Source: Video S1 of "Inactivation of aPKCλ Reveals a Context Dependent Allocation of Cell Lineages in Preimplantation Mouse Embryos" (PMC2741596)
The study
The authors inject two-cell mouse embryos with siRNA against aPKCλ, a kinase of the aPKC/PAR6 polarity complex, or with control siRNA, culture them, and ask what the kinase does in cell polarity and in the placing of cells inside or outside the embryo.

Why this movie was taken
It is part of the first description of embryos treated in all their cells. Both blastomeres were injected at the two-cell stage. Left panel: embryo given control siRNA. Right panel: embryo given siRNA against aPKCλ. The images look like transmitted light (grey), with no fluorescent marker mentioned for this movie. The microscope was an inverted spinning-disk system with the embryos kept in culture at 38°C. Filming covers the 8- and 16-cell stages, with one acquisition every 30 min according to the caption. No clock or scale bar is visible in the frames supplied.

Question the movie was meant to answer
Over the 8- and 16-cell stages, does the outward appearance of an embryo given siRNA against aPKCλ differ from that of a control, and if so, how and when?

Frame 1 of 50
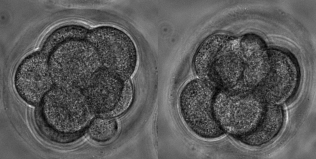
Each embryo is a cluster of blastomeres held inside the zona pellucida, the glycoprotein shell visible as a pale ring around the cells. From other work, mouse blastomeres change at the 8-cell stage in two linked ways. E-cadherin adhesion and cortical actomyosin flatten the cells against one another (compaction), and each cell polarises, with aPKC and PAR6 gathering at its contact-free apical surface. Divisions into the 16-cell stage then begin to give outer cells, mostly future trophectoderm, and inner cells, which found the inner cell mass. The experiment lowers aPKCλ by siRNA in all cells of one embryo and asks whether its outward form departs from the control given control siRNA.

Neither embryo has compacted yet. In both, the blastomeres bulge as near-spheres with deep notches between them, so cortical tension still rounds each cell and contacts remain limited. The overlapping cells fit roughly the 8-cell stage, though an exact count is not possible in one focal plane. The small round body at the edge of each embryo is probably a polar body, though a small blastomere or fragment is possible. The two embryos therefore start in a similar state, with no clear knockdown effect on shape. Unlabelled cells cannot show whether polarity has begun or how much aPKCλ remains.

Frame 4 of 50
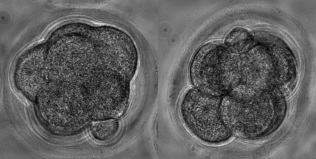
The control embryo has begun to compact. Over about 1.5 h its blastomeres spread their contacts, so the notches between them grow shallower, especially around the upper side, and the outlines of overlapping cells fade. The change builds steadily rather than in one step. Other work indicates that actomyosin tension rises at the contact-free surface and falls at E-cadherin contacts, pulling cells together; the first note's link between cortical tension and roundness holds only while contacts also stay tense. The small body beside the control stays round and excluded, as expected of a polar body.

The embryo given aPKCλ siRNA shows less flattening. Its blastomeres shift relative to one another, and the small body comes to protrude farther from the cluster, but several cells remain rounded, with a deep notch persisting between neighbours. Weaker compaction after knockdown is possible, but so is a simple lag between two embryos, and the shifting or rotation hides some contacts. This early difference does not yet establish a knockdown effect.

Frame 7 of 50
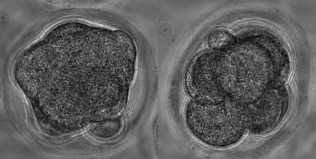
The control embryo's compaction is now well advanced. Over about 1.5 h its blastomeres keep widening their contacts, the notches reduce to shallow corners, and most boundaries between cells disappear in transmitted light, probably because the closely apposed membranes leave fewer curved edges to refract it. The outline remains angular, so compaction is not complete. The small body beside it no longer stays round, as the previous note had it: it broadens into a flattened oval against the embryo, perhaps squeezed or weakly adhering, or partly tilted out of view.

The blastomeres given aPKCλ siRNA still bulge individually, and one large cell lying over the others keeps a nearly circular outline. The whole embryo turns steadily within its zona, by about 12–14° over this interval, and the small body is carried round in the same sense; the cells are not migrating past one another to any great extent. Deep notches remain on the flanks, but the boundary between the two lowest cells fades, which may be local flattening or a change in overlap as the embryo turns. The gap from the control has widened, yet delayed compaction remains as plausible as impaired compaction. No division is evident in either embryo.

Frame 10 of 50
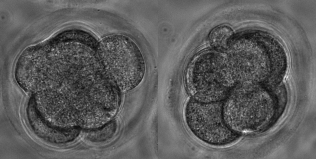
The control embryo abruptly loosens after holding its compacted, angular form for about an hour. Within one 30-min step, deep notches reopen, boundaries between blastomeres reappear and one large cell bulges far out of the cluster. This reversal probably reflects blastomeres entering the 8-to-16-cell divisions: in other work, blastomeres at this transition round up in mitosis and bulge out of the compacted embryo, to very different degrees from cell to cell (PMC2781390). The bulging cell is somewhat oval, but no cleavage furrow shows that it is dividing. General loss of adhesion is less likely, though only re-compaction would exclude it.

The embryo given aPKCλ siRNA stays lobed. In the same step, a cell below the large overlying one regains a complete, sharply edged round outline. It is as wide as the undivided blastomere seen in that part of the cluster 2.5 h earlier, before its boundary faded, so it is more likely a whole blastomere rounding up than a half-volume daughter. Rounding for mitosis would fit, and would put this embryo's entry into division close to the control's. The embryo also stops the slow turn it has made so far, so some change in overlap cannot be excluded. The embryos now look more alike, so rounded outlines at this stage cannot by themselves be read as a knockdown effect.

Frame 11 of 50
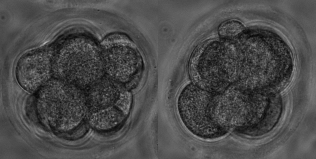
The control embryo is now most likely passing through its 8-to-16-cell divisions. Within 30 min, the large cell that bulged from the upper flank is replaced by a smaller round cell overlapping another profile, and the poorly resolved central mass separates into distinct rounded cells, several clearly smaller than their neighbours. Cleavage without growth halves cell volume, so the smaller profiles fit new daughters, and the remaining large cells suggest that the blastomeres divide out of step. This supports mitotic rounding over general loss of adhesion as the cause of the loosening. The divisions themselves fell between frames, and overlap prevents an exact count or identification of inner cells.

The embryo given aPKCλ siRNA swings back within its zona by about 16° in this step, reversing its earlier slow turn. Its round lower cell loses the sharp edge and blends with its neighbours, while a cell beside it comes further into view. The turn explains part of this; flattening, or the start of that cell's cleavage, could explain the rest. The large overlying cell still looks broad, so it has probably not divided, and deep flank notches remain.

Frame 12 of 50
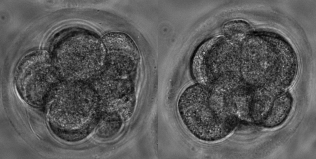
The embryo given aPKCλ siRNA is now probably in its own 8-to-16-cell divisions. Where one broad round cell overlay a neighbour in the lower part of the cluster, several narrower profiles with distinct boundaries appear within 30 min, including a small cell bulging at the flank. Cleavage of one or both cells would explain this, and would complete the rounding seen there an hour earlier. Turning is an unlikely cause, because the large cell beside them barely moves and the embryo as a whole shows no net rotation in this step. Reduced aPKCλ has then not blocked division, and this embryo trails the control only slightly.

In the control, the newly separated cells on one flank already press together: their notches fill, their boundaries blur and their outer surfaces form a nearly continuous contour. Daughters are probably rebuilding adhesive contacts after mitosis, which further weakens general adhesion loss as the cause of loosening. Division apparently goes on elsewhere: on the opposite flank, two overlapping profiles replace what was a single rounded cell. Two large cells stay round and sharply edged, perhaps still undivided, so re-compaction is local.

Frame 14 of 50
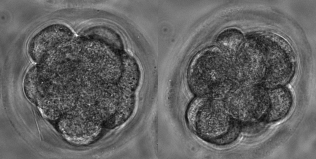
The control embryo probably completes most of its 8-to-16-cell divisions and begins re-compacting as a whole. Its two large round cells, suspected to be undivided, give way within 30 min to smaller profiles. Over the next 30 min the central cells lose their boundaries and merge into one mass, bordered by low-domed cells with shallower notches. Renewed adhesion after mitosis now makes general adhesion loss very unlikely as the cause of the earlier loosening. The central mass need not be inner cells, since outer cells lying over others would look the same.

The embryo given aPKCλ siRNA keeps dividing, out of step: first the large cell at the lower flank is replaced by a smaller round cell overlapping another, then the broad upper cells by several narrower ones. Reduced aPKCλ therefore does not appear to block cleavage. Its cells stay rounded and deeply notched, but because they probably divided later, this could still be mitotic rounding rather than failed re-compaction.

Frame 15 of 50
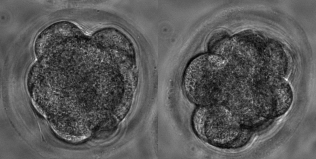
The aPKCλ siRNA embryo now probably begins to rebuild contacts in the part that has divided. Within 30 min the boundaries between its central cells, distinct one frame ago, largely fade, and the round cell low in the centre blends into a common mass, much as the control's central cells did earlier. Knockdown cells can therefore apparently still press together to some degree, which favours mitotic rounding as part of their previous separation, although the embryo also turns by about 12°, so shifting overlap could hide some edges. The recovery is uneven: the flank cells still bulge above deep notches, and the overlapping pair at the lower flank stays rounded, perhaps as recent daughters. One bulging flank cell is nearly as wide as an undivided blastomere, so division may not be over.

The control continues to re-compact. Its lower and side cells flatten into a smoother, nearly continuous contour, while two upper cells remain domed with a clear notch between them. The control is thus ahead, but its earlier divisions could account for this, so a lasting difference in adhesion is not yet shown.

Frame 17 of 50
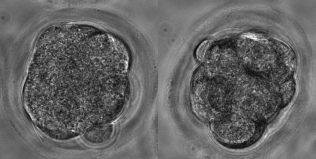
The control embryo re-compacts almost fully. Over 1 h its two upper domed cells sink into the common mass one after the other, first one and then its neighbour, and the notch between them closes. The outer cells now share a nearly continuous contour, interrupted mainly by the small excluded body. Renewed contact spreading has apparently overcome the rounding that accompanied division.

The aPKCλ siRNA embryo is still dividing. A large upper cell first rounds up with a sharp edge, then within 30 min is replaced by two smaller profiles, probably daughters, with a dark cleft bordering one of them. The broad bulging flank cell nearby also gives way to a lower contour over smaller, overlapping profiles, through division, flattening or a shift in position as the embryo turns. Individual cells remain visible and the lowest stays rounded. The embryos now differ clearly in form, but continued division still confounds a test of adhesion.

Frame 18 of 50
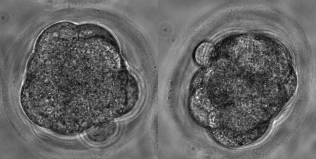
The aPKCλ siRNA embryo now compacts markedly. Within 30 min the dark cleft beside the presumed new daughters fades, the upper and flank cells come to share one smooth, domed contour, and the lowest cell loses its round inner edge and blends into the mass. Cells with reduced aPKCλ can therefore still spread contacts after division, which supports mitotic rounding as a main cause of their earlier separation. Shallow notches remain beside the lowest cell and on the opposite flank. The small body, previously pressed against the embryo, rounds up and stays excluded.

The control's smooth contour proves less stable than the previous note implied: a notch reopens between two upper cells, and a cell bulges from the flank near the small body. Its centre stays unresolved, so the loosening is confined to outer cells. A late division, fluctuating cortical tension or rotation could explain it. The two embryos now look similarly compact, so the clear difference seen one frame ago was at least partly one of timing.

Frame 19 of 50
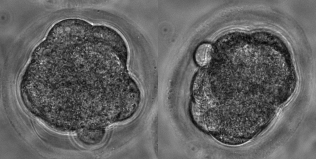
The aPKCλ siRNA embryo keeps compacting. Within 30 min its central cells merge into one evenly grained mass, the small profiles on the flank lose their inner edges, and the lowest cell sinks in, so the notch beside it on that flank nearly closes. A darker band now curves over the upper part of the mass. It could be outer cells spreading as a thin layer over their neighbours, but refraction at a curved edge could look similar. A shallow notch remains on the opposite flank, and a slight one appears at the top.

The control embryo turns within its zona by 10° or more, carrying its upper domes, the bulging flank cell and the small body round the rim in the same direction. Its outer cells also loosen further on their own account: the upper cells dome outward, and the notch separating them from the flank cell deepens, which turning in the plane cannot produce, although tilt could. No new smaller profiles show that division drives it. The knockdown embryo is now the smoother of the two, which argues against a simple, lasting loss of compaction after aPKCλ siRNA.

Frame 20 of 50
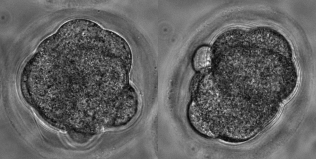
The aPKCλ siRNA embryo pauses in its compaction and loosens slightly at its surface. The dark band over its upper part broadens within 30 min into two domed, granular outer cells, with an edge separating them from the central mass. A new notch marks where one of them meets the flank, and a cell low on the opposite flank bulges more. This weakens the previous note's suggestion that outer cells were spreading thinly; they more probably round somewhat, though slight rotation could also expose them. The centre stays merged, so contacts there apparently persist.

The control keeps turning in the same direction, by roughly another 10°, so its upper cells take up new places on the rim chiefly because the whole embryo rotates. Its local loosening continues as well: the notch beside its flank cell sharpens and the cell's inner edge becomes clearer, as if it were rounding or losing contact. No daughters are resolved. The small body is carried along and flattens or tilts partly beneath the embryo. Surface loosening in both embryos suggests fluctuating contacts or tension rather than a knockdown-specific response.

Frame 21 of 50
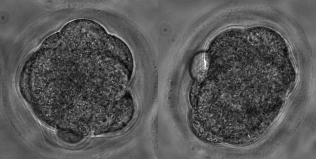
The aPKCλ siRNA embryo re-tightens, so its surface loosening of the previous interval was brief. Within 30 min the edge between its upper domed cells and the central mass fades, the notch where one of them met the flank nearly fills, and the cell low on the opposite flank loses its sharp rim and blends into a flatter contour. Contacts probably spread again as surface tension shifts, though a small rotation or focus change could also soften these edges. Shallow scallops still mark individual outer cells, and the small body is pressed into an oval.

The control's outer cells round further instead. The uppermost cell domes between sharper notches, and its neighbour now shows a distinct inner edge against the central mass, ending at the cleft above the flank cell. No daughters are resolved, so rounding before division and fluctuating contact tension both remain possible. The knockdown embryo is again the smoother, so reduced aPKCλ has not visibly prevented compaction so far.

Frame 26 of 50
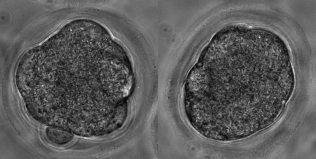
The aPKCλ siRNA embryo compacts further over 2.5 h, and its outer cells now share an almost smooth oval contour. The shallow scallops fade gradually, consistent with contacts spreading as tension pulls the free surfaces flat. The small body no longer protrudes. Over the first hour its free part shrinks while a pale granular patch grows just inside the contour, so it has probably slid over or under the outer cells; one focal plane cannot show whether it was enclosed.

The control tightens only in part. The inner edge of its uppermost cell fades and that cell's dome broadens, but shallow concavities persist. On the flank, a cell beside the cleft pushes outward, shifting the cleft and narrowing its neighbour's exposed profile. No daughters are resolved in five intervals, which weakens the earlier suggestion of rounding before division and favours shifting contacts or tension. Reduced aPKCλ still has not visibly impaired compaction, though one embryo per treatment cannot establish that knockdown enhances it.

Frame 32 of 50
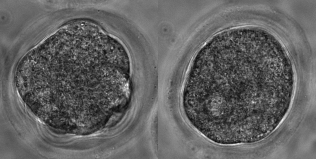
The aPKCλ siRNA embryo settles into a nearly circular, smooth mass over these 3 h. Its remaining flank notch fills within the first hour, so its outer cells have apparently kept widening their contacts and pulling their free surfaces level. The round granular patch, probably the small body, travels from the flank across the face of the embryo by about 0.3 embryo diameters in the first 2 h, then almost stops. The embryo's own grain turns by only about 10° in the plane meanwhile, far less than the patch's path of some 45° around the centre. The patch has therefore slid along the surface, or been carried by the embryo rolling out of the plane, rather than turned with it. It stays round and intact, which makes enclosure less likely, although a nucleus or pale cell cannot be excluded.

The control stays lobed for about 2 h, then changes in the last hour. Its small body flattens and disappears from the edge, the flank cell below the cleft thins to a sliver, and the uppermost dome lowers. Such changes in several places at once suggest tilting as well as local flattening. The cleft persists, and no new daughters are resolved in either embryo. The knockdown embryo thus remains visibly the smoother.

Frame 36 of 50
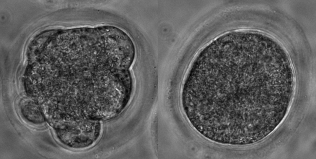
The control embryo turns within its zona over these 2 h, by 35–40°, and its form loosens again. The uppermost dome, the protruding flank cell and the small body all travel around the rim in the same direction, so the whole embryo is rotating rather than each cell migrating. The small body reappears at the edge, which supports tilting as the reason it had vanished. The flank cell last seen as a sliver bulges out within the first hour, then stands out as a rounded lobe behind a deep notch. Tilt may expose it, but its persistence suggests limited contact spreading or high cortical tension. As it emerges it already holds dark, vacuole-like inclusions, a possible sign of stress in that cell. Rounding for the next division is possible, although no daughters appear. Other outer cells also dome between sharper notches.

The aPKCλ siRNA embryo stays smooth and nearly circular, so its compact form is now sustained. Its granular patch fades and is gone by 1.5 h, probably moving out of focus; if it was a nucleus, nuclear envelope breakdown could also explain this, but no cell rounding follows.

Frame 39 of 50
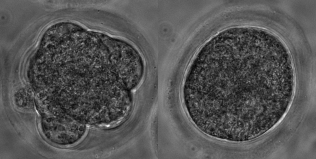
The control embryo keeps turning within its zona without re-compacting. Over 1.5 h its two protruding lobes and the small body travel steadily around the rim in the same direction, by roughly 20°, so this is again mostly whole-embryo rotation. Cells also change relative to one another. One outer cell rises into a dome with a new notch beside it, while the inner edge of the neighbouring lobe becomes clear by the end, probably through rounding or limited contact spreading, though tilt could expose such borders. The lobe behind the deep notch stays rounded but does not divide over these three intervals, which makes rounding for an imminent division less likely. The small body abruptly becomes smaller and more granular within the first 30 min, through loss of focus, tilt or perhaps degeneration.

The aPKCλ siRNA embryo keeps its smooth, nearly circular form. Cells with reduced aPKCλ have therefore sustained compaction without visible rounding, which makes nuclear envelope breakdown a less likely reason for the earlier patch's disappearance.

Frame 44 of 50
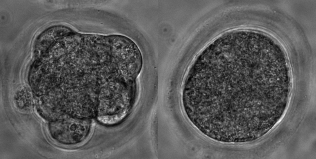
The control embryo loosens further as its outer cells become individually distinct. Over 2.5 h the dome on the upper flank gains an inner edge, and the cell between the two protruding lobes, previously merged with the mass, becomes outlined: first faintly, then within the last hour by a sharp dark boundary. Rotation has nearly stopped and the small body holds its place, so turning explains less than before. These cells probably round by raising cortical tension or losing contact area, though overlap or tilt could sharpen borders. About 15 h after most 8-to-16-cell divisions, rounding before the next round is plausible, but no clear daughter pair is resolved. The lowest lobe stays undivided. The vacuole-like inclusions it has held since it emerged now stand out as distinct rings, so possible stress in that cell has lasted about 5 h.

The aPKCλ siRNA embryo rocks back and forth within its zona, by some 10–20° at a time, and its outline shifts only slightly between circular and ovoid. It stays smooth throughout, so its cells sustain compaction while the control loses it, but loosening specific to this control embryo could exaggerate the contrast.

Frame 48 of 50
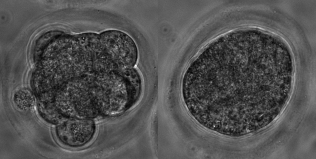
The control embryo's outer cells round and rearrange further over this 2 h interval. Beside the outlined cell between the protruding lobes, a second rounded profile becomes visible from about the third frame, and in the last 30 min the border between them softens, so that one broad, double-lobed outline spans the lower face. Another flank cell emerges beside it behind a dark crescent and a sharp notch, while an arc sets off the upper lobe. Rising cortical tension or shrinking contacts could round these cells. The double profile is unlikely to be a daughter pair, because the outlined cell keeps its width as its neighbour appears; a slight turn of roughly 10° may help expose a neighbour already there. The lowest lobe stays undivided and looks narrower than when it first stood out. Its large vacuole-like inclusions give way to a cluster of smaller granules, through change in the cell or a shift in focus, so stress remains possible.

The aPKCλ siRNA embryo gradually flattens on one side and becomes an oblique oval, turning by about 12° in the last step. A tiny cleft at its rim, probably between outer cells, appears and fades without spreading. Its contacts therefore apparently accommodate deformation and turning while compaction persists, with no visible cavity.

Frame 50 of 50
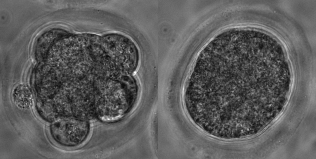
The control embryo keeps most of its outer cells rounded and re-compacts only locally. A cleft first separates the two halves of the double-lobed profile, so these are two cells. By the end, one half has largely merged into the central mass, while the other remains a distinct dome beside the flank cell, much as the outlined cell stood before. As that cell has kept its size, the pair are more likely old neighbours moving in and out of focus or contact than recent daughters. The lowest lobe still holds a cluster of granules, vacuole-like bodies show in the upper lobe and the flank cell too, and the small body has become coarsely granular. Stress therefore may not be confined to one cell, and the small body is probably degenerating, as polar bodies commonly do.

The aPKCλ siRNA embryo goes from an oblique oval to a rounder form, while turning back by nearly 20°. A thin boundary between outer cells briefly extends inward from the rim, then fades without opening a notch, so contacts apparently hold during reshaping and turning.

The final contrast is clear: the knockdown embryo, initially slower to compact, has stayed smooth while the control has loosened. Reduced aPKCλ thus did not prevent compaction here, but one embryo per treatment cannot show that it enhances it, and outlines reveal neither polarity nor inner-cell number.

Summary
Mouse blastomeres compact when E-cadherin contacts widen and cortical tension at the free surface pulls cells together (PMC8096435); mitotic rounding temporarily opposes this. Both embryos started as uncompacted clusters of about eight cells. The control compacted by about 3 h, while the aPKCλ siRNA embryo stayed lobed and slowly turned. At about 4.5 h the control loosened abruptly, and smaller profiles then indicated 8-to-16-cell divisions until about 6.5 h, with near-complete re-compaction by 8 h. A knockdown blastomere also rounded up at about 4.5 h. Divisions there probably ran from about 5 to 8 h, so they began close to the control's and ended later; a spread of several hours is usual (PMC2781390). The embryo then compacted quickly at 8.5–9 h.

After that their behaviours diverged. The knockdown embryo loosened briefly at 9.5 h, was nearly smooth by 12.5 h, and held a compact, near-round to oval form until 24.5 h, though it rocked within its zona. The control's outer cells loosened from 8.5 h, partly while the embryo turned, tightened partly, then rounded increasingly from about 16–17.5 h during a second large turn, with some local re-compaction at the end. No clear further division or cavity was seen in either embryo.

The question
The movie answers partly. These two embryos do differ outwardly, in different directions at different times. Frames 4–7 show slower flattening after aPKCλ siRNA at the 8-cell stage, but embryo-to-embryo lag could explain it. During divisions (frames 10–18) differences largely follow division timing. From frame 19 the knockdown embryo is usually the smoother, clearly so in frames 26–50. Reduced aPKCλ therefore did not prevent cleavage or compaction here.

The paper's companion tubulin and ezrin movies help. In another aPKCλ siRNA embryo, blastomeres compact before dividing, bulge out with a spindle inside, press back and end smooth, so slow early flattening is not a constant effect of knockdown. Their control stays scalloped after its divisions, so a lobed control is not unique to this movie.

Whether knockdown promotes compaction is unresolved: there are very few embryos per treatment, the control here may be stressed or approaching its next division, and remaining aPKCλ is unknown. Unlabelled outlines reveal neither polarity nor inside-cell number.

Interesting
1. Knockdown cells kept free surfaces flat for roughly 12 h. Other work finds that the apical domain inhibits actomyosin contractility (PMC8096435), so loss of aPKC there might raise tension and strengthen compaction, or slow entry into mitosis. The form is certain; the cause is a guess. Test: replicate embryos, siRNA-resistant aPKCλ rescue, micropipette tension measurements, and myosin and histone reporters.

2. The control loosened late without clear divisions. One lobe stayed undivided and held vacuole-like inclusions from about 16.5 h, and similar bodies appeared in other cells near the end. This could be rounding before the 16-to-32-cell divisions, or stress. Loosening is well supported; confidence in either cause is low. Test: histone and membrane reporters, viability dye, lower light dose, and longer culture to the blastocyst.

3. The knockdown embryo's small body sank from view by about 12.5 h, and a granular patch crossed the embryo, fading by about 17 h. The patch moved much farther than the embryo turned in the plane, so it may be a polar body sliding across the surface, or carried by an out-of-plane roll; enclosure or a nucleus are less likely. Confidence is moderate for the body, low for enclosure. Test: three-dimensional membrane and DNA imaging.

